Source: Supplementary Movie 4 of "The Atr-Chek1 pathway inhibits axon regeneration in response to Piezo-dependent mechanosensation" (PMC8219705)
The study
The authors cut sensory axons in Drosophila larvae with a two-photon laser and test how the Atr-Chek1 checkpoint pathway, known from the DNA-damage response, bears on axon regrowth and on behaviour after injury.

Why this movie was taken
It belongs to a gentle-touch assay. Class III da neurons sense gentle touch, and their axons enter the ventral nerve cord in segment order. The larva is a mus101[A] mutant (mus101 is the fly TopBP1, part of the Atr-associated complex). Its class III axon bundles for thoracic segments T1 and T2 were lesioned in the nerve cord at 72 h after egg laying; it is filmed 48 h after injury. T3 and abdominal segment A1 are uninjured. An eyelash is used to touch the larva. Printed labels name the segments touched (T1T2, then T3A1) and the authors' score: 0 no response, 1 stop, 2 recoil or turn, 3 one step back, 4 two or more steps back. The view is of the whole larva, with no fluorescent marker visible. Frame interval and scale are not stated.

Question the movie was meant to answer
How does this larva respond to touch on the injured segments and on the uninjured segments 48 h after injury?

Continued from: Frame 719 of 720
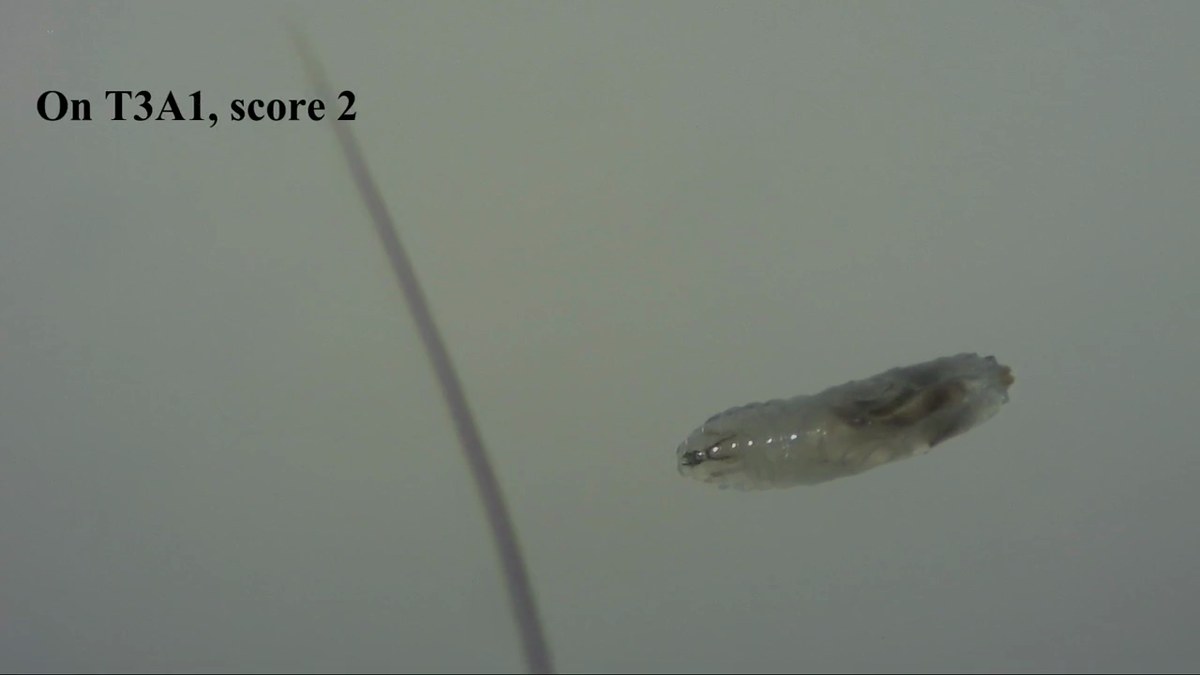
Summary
Class III da neurons detect gentle touch in the skin and send axons into the ventral nerve cord. In other work, circuits there halt crawling and trigger withdrawal, and killing class III neurons largely abolishes backward crawling evoked by an eyelash (PMC7605633). This mus101 mutant had its T1T2 axons cut 48 h earlier. Times are frame numbers, as no interval is given.

The larva crawled, paused and resumed without clear touch (frames 1–83), so its motor rhythm worked. After apparent contact at the head or front of T1, it pulled back about one-eighth of a body length (119–155), then stayed put with a shallow head bend until an eyelash at the tail was followed by a short forward movement (about 331–345). A second anterior touch was followed by a recoil of about one-fifth of a body length and a strong head turn (461–509).

After a cut in the recording (by 513), the larva crawled again, recoiled from a touch near T3 by about one-fifth of a body length (605–645), then relaxed slowly with a shallow bend and no step back (719).

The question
The movie answers this partly. Touches labelled T1T2 were followed by recoil (119–155) and by recoil with turning (461–509). The T3A1 touch was followed by recoil and then only a shallow bend (605–719). No clear backward step occurred, so the behaviour fits the printed score of 2 for both regions and shows no obvious deficit on the injured side.

The paper's companion movies give a comparison. A mus101 larva 8 h after injury and a wild-type larva at 48 h were each scored 0 at T1T2 and 2 at T3A1. In both, a sharply focused hair crossed the head without a comparable withdrawal. This suggests that head receptors alone need not trigger a recoil, and it fits recovered T1T2 input in the present larva.

Where the touch landed is less certain. The anterior contacts lay at the head or front of T1, and the hair crossed the head as the T3A1 recoil finished. With one larva per condition and unmeasured force, recovery or axon regrowth cannot be proved; spared axons or other receptors could contribute.

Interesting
Crawling stayed suppressed after the first recoil, well beyond contact, until the tail was touched (155–331), and longer than the earlier untouched pause. The larva also stayed put after the T3A1 recoil until the movie ended (645–719). Touch may leave a lasting state in the motor circuits. Confidence is moderate to low, since larvae also pause spontaneously. Timed touches and sham approaches, with calcium imaging of nerve-cord interneurons, could test this.

The gut slid rearward before all three recoils (121–143, 433–451, 605–623), but it did the same as strides ended without touch (33–45, 71–93, 547–563). It is therefore probably a phase of the stride and not the start of the response. All three recoils began just after it, so touch may act more readily at that phase, or the experimenter may have waited for a pause. Confidence is low. Touches delivered at set phases of the stride would test it.

All three recoils were followed by a head bend: about 7° after the first, a strong curl after the second, and about 8° after the T3A1 touch. Only the second was clearly a turn, and a similar shallow bend arose without touch (513–531). In the wild-type companion movie a T3A1 touch led to a strong curl, so touch position alone does not explain turning. In other work, stronger anterior touch gives a larger change of direction (PMC3514245), so unequal force is a good candidate. Confidence is low with three touches. Calibrated, randomised touches to each segment in uninjured and injured larvae, scored blind, would test it.

